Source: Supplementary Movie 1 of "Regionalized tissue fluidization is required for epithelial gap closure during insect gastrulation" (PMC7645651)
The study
The authors image living Tribolium embryos to examine the cell behaviour and mechanics of the serosa, an extraembryonic epithelium at the egg surface, during gastrulation. They use light-sheet and confocal imaging, cell segmentation, laser cuts and gene knock-down.

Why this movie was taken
It is the basic whole-embryo view of early development, with no cut or knock-down. The transgenic embryo carries Histone (H2A)-eGFP, which marks all nuclei (shown in grey). It was embedded in agarose with fluorescent beads, recorded by multi-view light-sheet microscopy from 5 angles every 1.5 min at 22 °C, and rendered in 3D. Top: lateral view; bottom: ventral view of the same embryo; anterior left in both. The printed clock (hh:mm:ss) runs from 00:00:00 to 07:10:00 over 44 frames, so about 10 min per frame if evenly spaced. Scale bars 50 µm.

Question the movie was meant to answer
How do the arrangement, spacing and position of nuclei over the egg change during early embryogenesis, and do regions differ?

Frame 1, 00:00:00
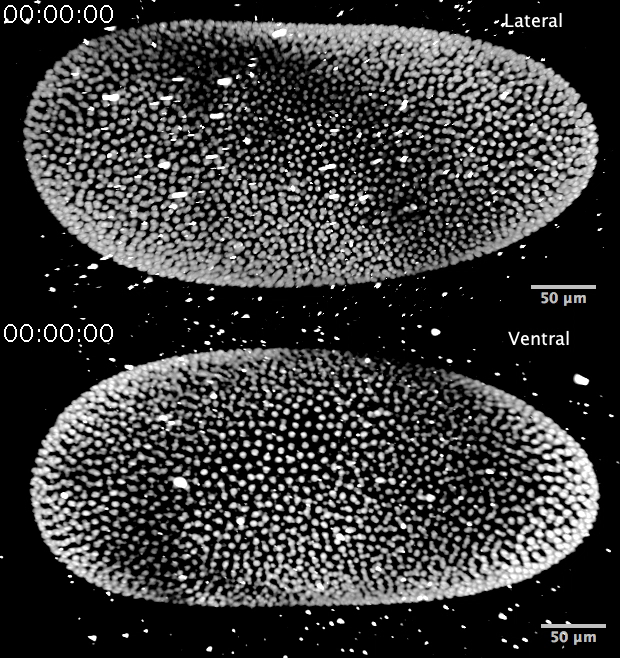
The embryo is one layer of nuclei covering a yolk-filled egg. In Tribolium, early nuclei divide in shared cytoplasm, reach the surface and continue dividing there, after which membranes enclose them as cells. Other work shows that this uniform blastoderm then splits into two tissues. Anterior-dorsal cells, specified by zen1, become serosa: they stop dividing, enlarge and endoreplicate. The remaining cells form the germ rudiment (embryo proper plus amnion), which condenses ventrally and posteriorly and folds inward while the serosa spreads to enclose it. Because H2A-eGFP marks every nucleus, spacing between nuclei approximates local cell density, and drift of nuclei follows tissue flow. Membranes, tension and myosin remain unseen, so the film can show where tissue spreads or packs but not which forces drive it.

At the start, the embryo is still an undifferentiated blastoderm. Small, similar-sized nuclei cover the egg from pole to pole in both views, with no sparse anterior cap, dense germ rudiment, fold or serosal window. Dim patches and the crowded rim probably reflect uneven signal and surface curvature rather than fate. Many nuclei sit in close pairs or short chains, perhaps after a recent division, but blurring between neighbours could look the same. Whether cellularisation is complete cannot be judged from nuclei alone.

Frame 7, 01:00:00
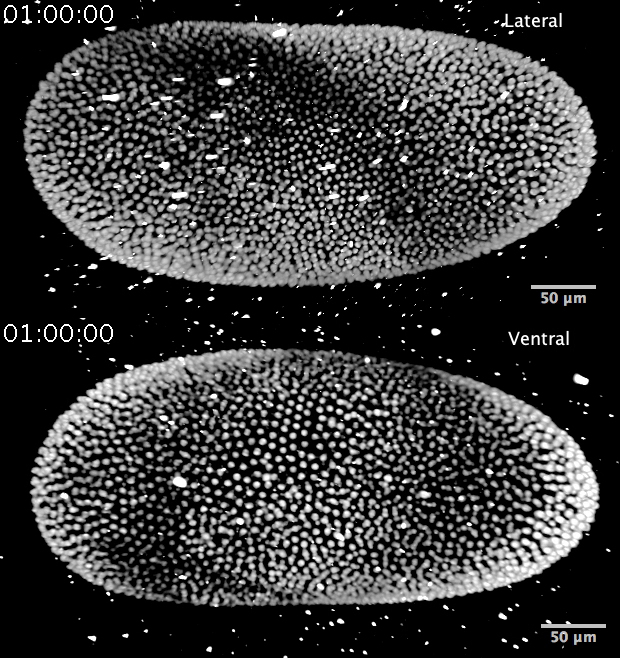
The blastoderm spends this hour in a quiet phase: its nuclei shift slightly against the stationary beads, but they neither divide again across the egg nor sort into two tissues. Nuclear spacing stays close to what it was in both views, whereas a synchronous division would have roughly doubled local density. The embryo is therefore probably in a long interphase, slowed further by the 22 °C temperature. In other insects, late blastoderm cycles lengthen like this as zygotic transcription rises and membranes grow between nuclei, but neither process is visible with a histone marker.

The close pairs and short chains of nuclei largely persist, which weakens the earlier suggestion of recent division, since daughters should have spaced out by now; blurring between neighbours fits better. The ventral posterior pole looks a little brighter and fuller, but without clear inward flow this is not evidence of germ-rudiment condensation. Any serosal fate is still invisible as spacing.

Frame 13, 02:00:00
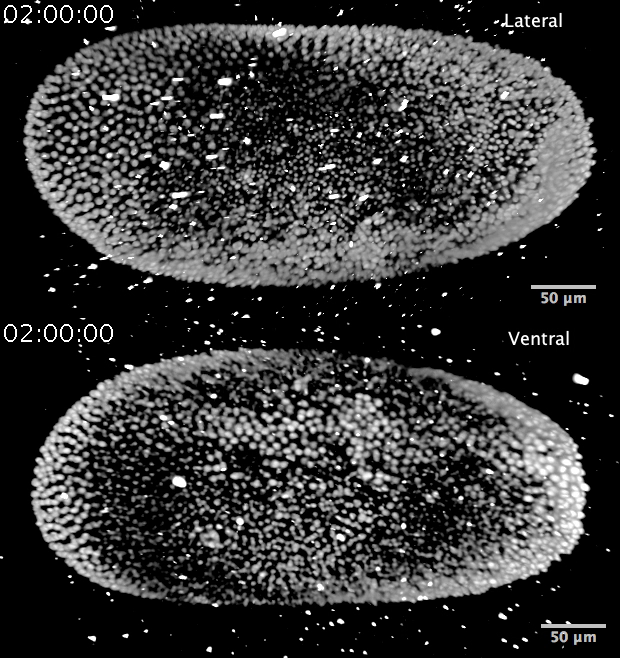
The quiet phase ends with a round of division in the future germ rudiment. At 01:40, nuclei on the posterior flank turn into short rods and close parallel pairs, as chromosomes do at metaphase and anaphase, and by 02:00 much smaller nuclei lie there and across mid-egg. Mid-ventral nuclear density rises by about a fifth after 01:00, while patches of larger nuclei persist, so the wave is asynchronous. Anterior nuclei stay large and rounded, show no such figures and do not gain density. This fits the germ-rudiment-specific mitosis that marks blastoderm differentiation in Tribolium (PMC11274815). The two tissues therefore first differ mainly because one divides and the other does not; the serosa has not visibly spread, and no sharp boundary can be drawn.

The posterior pole also changes shape. It begins to blunt at about 01:10, before division is visible, as nuclei crowd into a nearly continuous sheet over the pole and posterior-ventral flank. In the lateral view its tip draws back about 10 µm by 01:40, then rounds out again by 02:00, so this first flattening is not steady. Condensation is probably beginning, but no pit or fold is yet clear.

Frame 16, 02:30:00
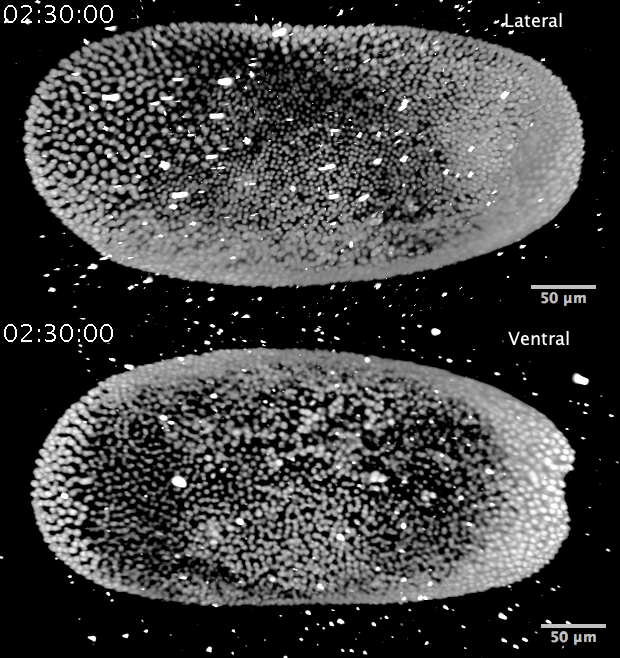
The posterior germ rudiment flattens at its pole while its cells keep packing together. The tip draws back roughly 10 µm between 02:00 and 02:30, and the ventral outline carries a small notch that is not clearly a pit. On the flank facing the lateral view, nuclei just in from the pole become dim and hard to resolve, so tissue there may be starting to sink. In other Tribolium embryos, posterior cells constrict apically to make the primitive pit while the germ rudiment condenses (PMC6794076), but a histone marker cannot show apical surfaces.

The dense posterior sheet extends further forward and dorsally. Nuclei on the posterior-dorsal flank drift ventrally and toward the pole by roughly 5 µm every 10 minutes, so condensation includes real inflow. Mid-ventral density rises by about another sixth, and smaller, more even nuclei largely replace the patches of larger ones, so the division wave is nearing completion. Anterior nuclei stay large and their density hardly changes. The contrast with presumptive serosa sharpens, yet the early flattening occurs before any obvious large-scale serosal expansion.

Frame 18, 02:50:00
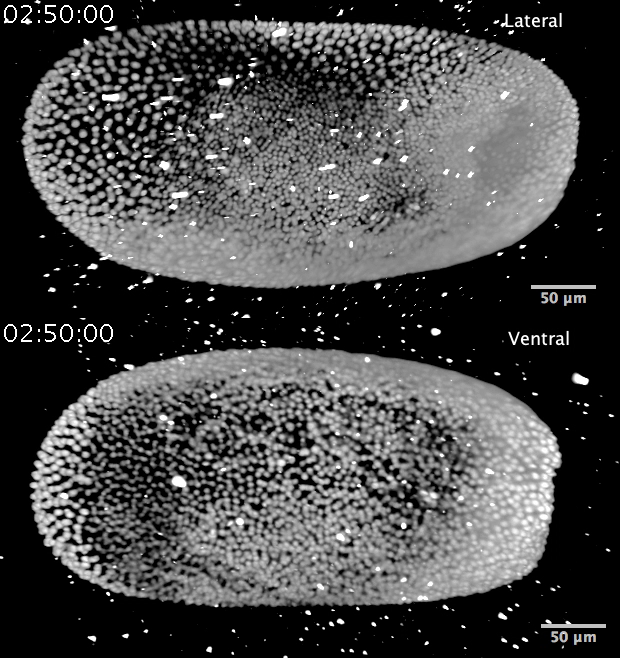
The germ rudiment probably begins to sink inward on its posterior flank while the pole itself keeps flattening. In the lateral view a curved edge appears by 02:40, well in from the pole. By 02:50 a broad patch behind it has dim, unresolved nuclei, as expected if the sheet there lies below its surroundings. The flank's outline is indented by only a few micrometres, so this would be a shallow depression rather than a deep fold. It is probably an off-centre start to the primitive pit; in other Tribolium embryos the posterior fold varies widely in appearance and progress (PMC6794076). At the pole, the tip draws back roughly another 10 µm in the ventral view and its notch opens out into a nearly straight edge.

Germ-rudiment cells continue to crowd together: the dense posterior sheet reaches further forward, and gaps between mid-ventral nuclei narrow. Inflow, cell elongation and late divisions could all contribute.

Dorsally, the opposite happens. Nuclei along the back become larger and more widely spaced, well into the posterior half, and anterior nuclei also separate slightly. The presumptive serosa is now an oblique anterior-dorsal domain. Its cells are probably starting to spread as the germ rudiment condenses, though which pulls or yields remains unknown.

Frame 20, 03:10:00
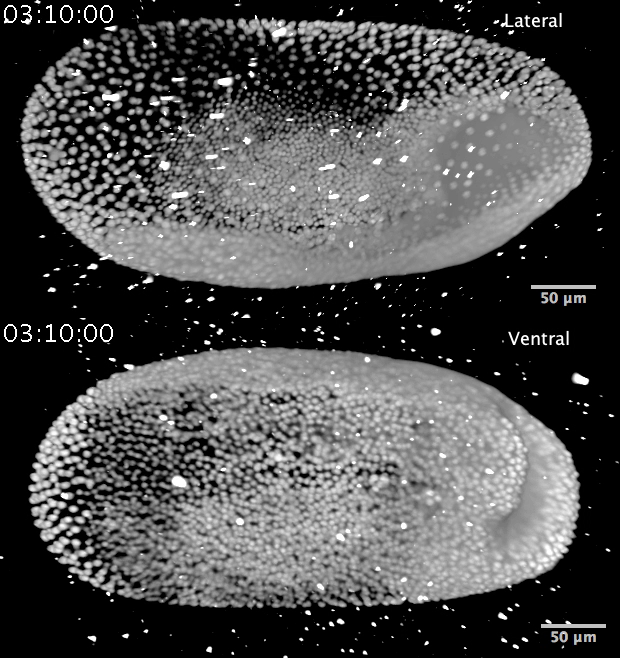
The inward fold now reaches the ventral surface: the flattened posterior plate sinks and becomes separated from tissue coming around the pole. A shallow curved crease appears at about 03:00 and deepens within ten minutes into a crescent-shaped groove, lopsided across the ventral side, with a sharp anterior lip. Behind it, a new rounded rim extends the pole by 10–15 µm, so the flattening was a brief prelude. This is probably the primitive pit widening into the posterior amniotic fold, whose rim would carry prospective amnion and serosa over the embryo.

Dorsally, large nuclei spread farther apart, right up to the posterior pole, fitting serosal expansion as dorsal tissue moves around it. On the posterior flank, where the sheet had looked sunken, scattered bright nuclei now lie over a smooth, unresolved sheet. They are round, about 12 µm apart, and largest near the sheet's dorsal-anterior border. They are therefore probably a thin surface layer of spreading serosa or prospective amnion over germ rudiment that has sunk, rather than dividing cells, though no membranes prove the layering. Mid-ventral gaps keep closing as condensation continues.

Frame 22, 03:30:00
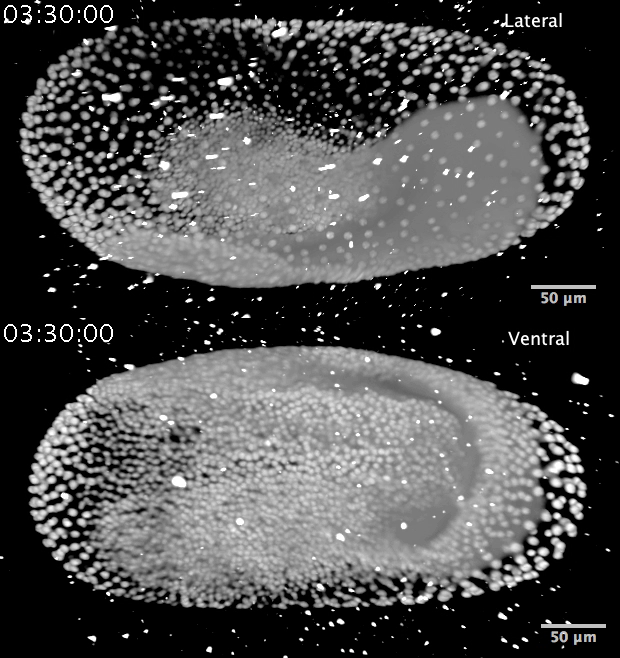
The posterior amniotic fold now advances over the ventral face, with serosa following around the pole behind it. Its groove moves about 45–50 µm forward in 20 minutes, and one arm extends far along the flank while the other stays short and hooked, so the rim closes asymmetrically.

Large serosal nuclei replace the crowded cells at the posterior pole: they appear on its dorsal side by 03:20 and all around it by 03:30. Wide gaps there show that the dense embryonic tissue has withdrawn from beneath the pole. The serosa also thins out dorsally, consistent with cells spreading as they flow around the egg, though neighbour exchange cannot be ruled out.

On the posterior flank, evenly spaced round nuclei now form a continuous layer over the smooth sheet, and their typical spacing widens from about 12 to 17 µm while their size stays the same. They are most likely serosal cells stretching over internalised germ rudiment. Nearer the rim, nuclei are smaller and closer together, perhaps prospective amnion or serosa not yet spread. Mid-ventral germ-rudiment nuclei continue to pack, and their anterior-lateral boundary sharpens.

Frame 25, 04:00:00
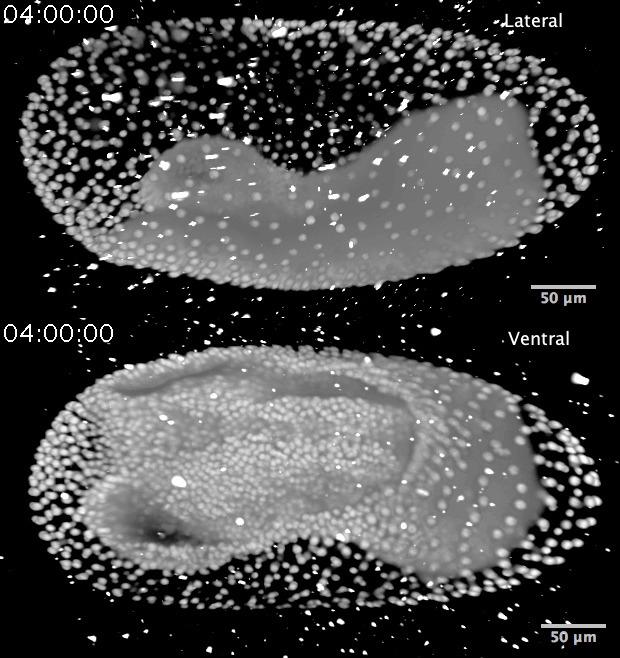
The amniotic fold now extends along the flanks to the head, turning the posterior crescent into a lopsided horseshoe around the shrinking area of exposed embryo. The posterior rim advances about 45–50 µm in 30 minutes, somewhat slower than before. A second groove opens beside the head at about 03:50 and lines up with the long flank arm. On that flank, scattered large nuclei over a smooth sheet replace crowded small ones, so serosa has probably covered most of the internalised tissue.

Tissue at the head lobes bends inward too. Each lobe develops a depression by 03:50; one is largely obscured by 04:00, while the other lengthens into an open trough. These may be the start of head folds: in other Tribolium embryos anterior and lateral folds help close the window (PMC11274815). Apical constriction or buckling under compaction could cause the bending.

The germ rudiment narrows between head and posterior lobes, and sparse dorsal serosa fills the resulting waist. Behind the rim, serosal nuclei become larger and sparser with distance and some line up in streaks, suggesting that cells spread and perhaps stretch after rounding the edge. The anterior ventral border shows no comparable fold, so closure remains mainly posterior and lateral.

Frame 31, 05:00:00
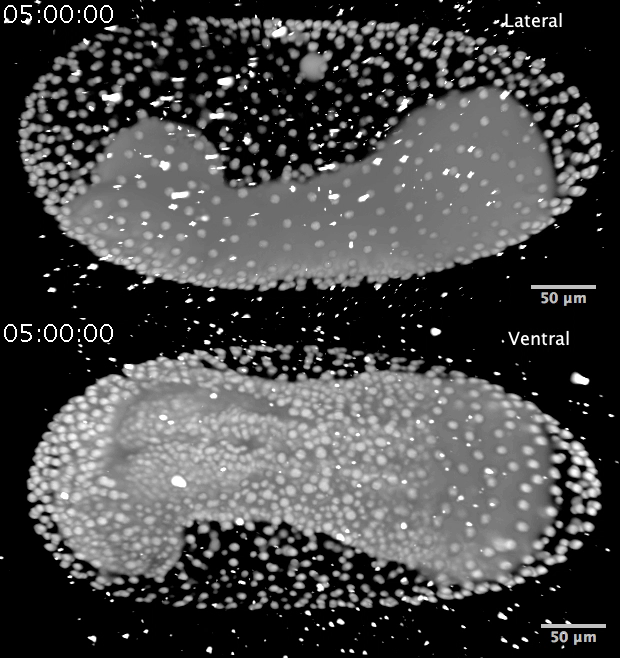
The amniotic fold becomes a closed ring, and the serosa now advances over the embryo from every side. Between about 04:10 and 04:30 a groove joins the two head depressions across the anterior border, which had no fold an hour ago, turning the horseshoe into a serosal window. Its posterior rim moves forward by very roughly 100 µm, leaving mainly the head exposed. Large serosal nuclei now overlie the smaller trunk nuclei.

Nuclei near the posterior rim look stretched and aligned around 04:40, but many are rounder and better spaced by 05:00. As its perimeter shrinks, the rim can border fewer cells, so cells probably narrow along it or leave by exchanging neighbours; a contractile rim could help, but neither is resolved.

Beneath the serosa, the embryo reshapes too. The head lobes draw together around a midline cleft with a small pit, possibly mesoderm internalising. The waist shifts headward and the covered head reaches further forward, suggesting that germband elongation is beginning. A rounded dorsal body appears around 04:30 and enlarges; its identity is unclear, perhaps clustered yolk nuclei.

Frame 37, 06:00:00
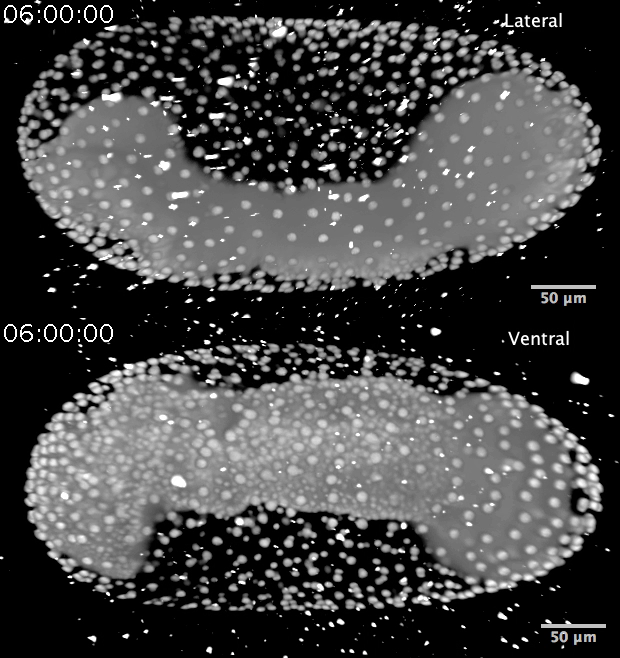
The serosa finishes enclosing the embryo, while the germband beneath narrows and lengthens. The groove around the head shrinks and fades between about 05:10 and 05:30, after which large serosal nuclei overlie the head and trunk with no clear opening. The window has therefore probably closed, though fusion and membrane separation cannot be resolved. Serosal cells remain crowded over the head, the last area covered, so spacing has not yet evened out across the egg.

The trunk narrows posteriorly from roughly 140 to 110 µm, while the head shifts toward the anterior pole and the posterior lobe moves about 30 µm toward its pole. This supports germband extension, probably by cell intercalation, although division may contribute and individual exchanges are not tracked.

Gaps open between serosal nuclei and the embryo along the ventral margin, suggesting that the embryo is detaching and sinking. The dorsal body fades by 05:40, perhaps by sinking into yolk or dispersing; its identity remains uncertain.

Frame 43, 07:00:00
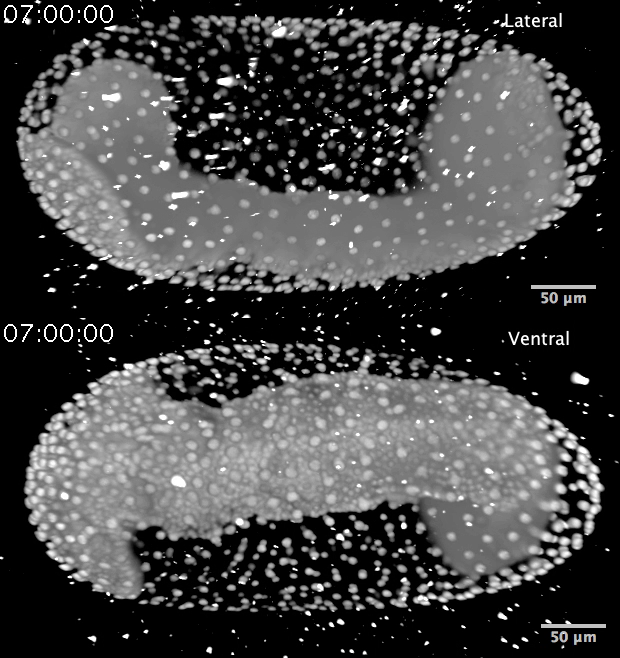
The closed embryo now moves separately from the serosa: its germband keeps lengthening and bends around the yolk while the serosal layer stays at the egg surface. In the lateral view the head rises dorsally by nearly 30 µm, and the posterior lobe climbs by about 15 µm. A gap of roughly 25–30 µm opens beneath the posterior serosa, so the embryo has sunk from that pole.

Dense trunk tissue with resolved small nuclei also extends farther over the posterior lobe, especially after 06:30, ending at a sharp border with smooth tissue. Mid-trunk width narrows only slightly, to about 100 µm, so extension probably continues, but part of the dorsal shift could be rotation. Indeed, the trunk tilts across the egg and its anterior part shifts toward one flank, where a dense nuclear sheet appears on the head from 06:40; its tissue identity is uncertain.

Serosal nuclei remain large and widely spaced over the trunk but crowded around the head, so serosal spacing has not evened out.

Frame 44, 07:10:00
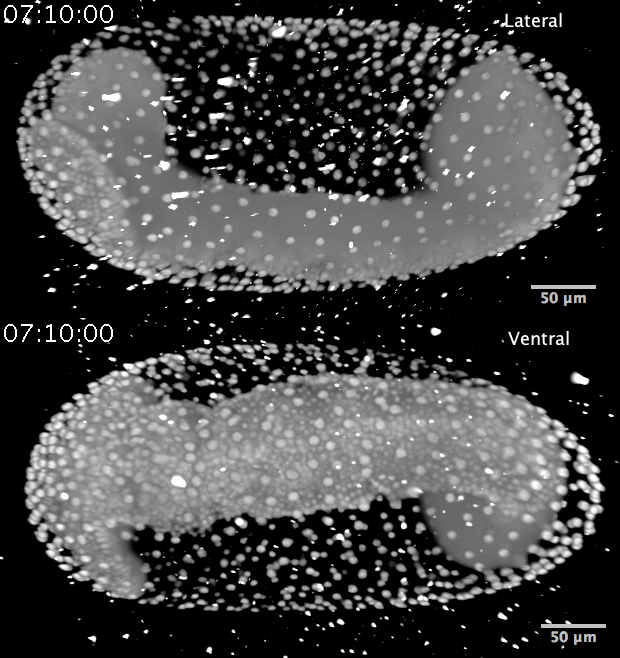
The serosa now holds still while the embryo keeps reshaping beneath it. Individual large serosal nuclei over the trunk stay within about 2 µm of their earlier positions, whereas the head rises dorsally by roughly 8 µm and its nuclear-dense sheet climbs about 12 µm along the flank. This supports independent movement of the two layers, as expected once the serosa is a separate envelope, though their membranes remain unseen.

The posterior embryo moves about 5 µm back toward its pole, partly refilling the gap there, while its dorsal tip narrows and stops rising. The earlier sinking from that pole was therefore not a steady withdrawal. Trunk width hardly changes, so continued germband extension is plausible, but bending or rotation could produce these small shifts too.

Serosal nuclei remain sparse over the trunk and crowded around the head. The film ends with this regional difference intact: completing enclosure has not quickly evened out serosal cell spacing.

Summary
The blastoderm starts as an even layer of nuclei and separates into two tissues: a serosa that spreads over the egg and a germ rudiment that divides, packs and folds inward. It changes little for the first hour; the posterior pole blunts from about 01:10, and a wave of mitosis crosses the posterior and middle of the egg from about 01:40, sparing the anterior. By 02:30 posterior and ventral-flank cells have crowded together while anterior nuclei stay large and well spaced. The posterior plate flattens, its flank probably begins to sink by 02:40–02:50, and a ventral crease opens at about 03:00. By 03:30 the amniotic fold is moving over the ventral side and large serosal nuclei surround the posterior pole. The fold gains flank and head arms by 04:00, then an anterior border by 04:30, forming a closing serosal window. No opening is clear after about 05:30, so the serosa has probably sealed. The germband meanwhile narrows, lengthens and bends around the yolk, and by 07:10 it moves separately from a nearly still serosa. H2A-eGFP shows these movements, but not the forces behind them.

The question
The movie answers this clearly for tissue-scale arrangement and partly for cell behaviour. Nuclei are almost evenly spaced at 00:00. By 02:30 they are dense posteriorly and sparser anteriorly, so regions do differ; part of that difference comes from division, which is visible in the germ rudiment but not in the anterior cap. At 03:30 serosal nuclei are widely spaced dorsally and around the posterior pole, while ventral germ-rudiment nuclei crowd together ahead of the advancing fold. At 05:00 serosal nuclei overlie the trunk, leaving mainly the head exposed. At 07:10 they enclose the whole embryo, sparse over the trunk and crowded near the head. Wider spacing fits cell spreading, but without membranes or cell tracks the movie cannot separate spreading from neighbour exchange, and its 10-minute steps are too coarse to count divisions.

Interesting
First, serosal nuclei stay crowded near the head more than 1.5 hours after apparent closure. Late-covered cells may remain less stretched, or the tissue may be too stiff to relax. In other embryos, variation in serosal cell area was evenly distributed along the long axis once spreading was complete (PMC6794076), so the crowding may be temporary. I am confident of the pattern, less so of the cause. Membrane segmentation and laser cuts in both regions would test this.

Second, the fold closes unevenly: the posterior flank seems to sink before the ventral crease opens, one flank arm is long and the other hooked at 03:30, and the trunk later lies obliquely. This could reflect unequal tension or variable fold initiation; the look of this fold is known to vary between embryos (PMC6794076). The head's midline cleft sits about 20° off the centre of the ventral view, so a rolled egg also affects how the two sides look. My confidence is moderate. Comparing many embryos aligned to the midline, with myosin and membrane markers, would show whether the bias is consistent.

Third, a rounded dorsal body about 20 µm across appears around 04:30, is prominent at 05:00 and fades by 05:40. It may be clustered yolk nuclei or extruded cells. Its presence is clear, its identity a guess. Membrane and yolk-nucleus markers, with optical sections, could identify it and show whether it recurs.

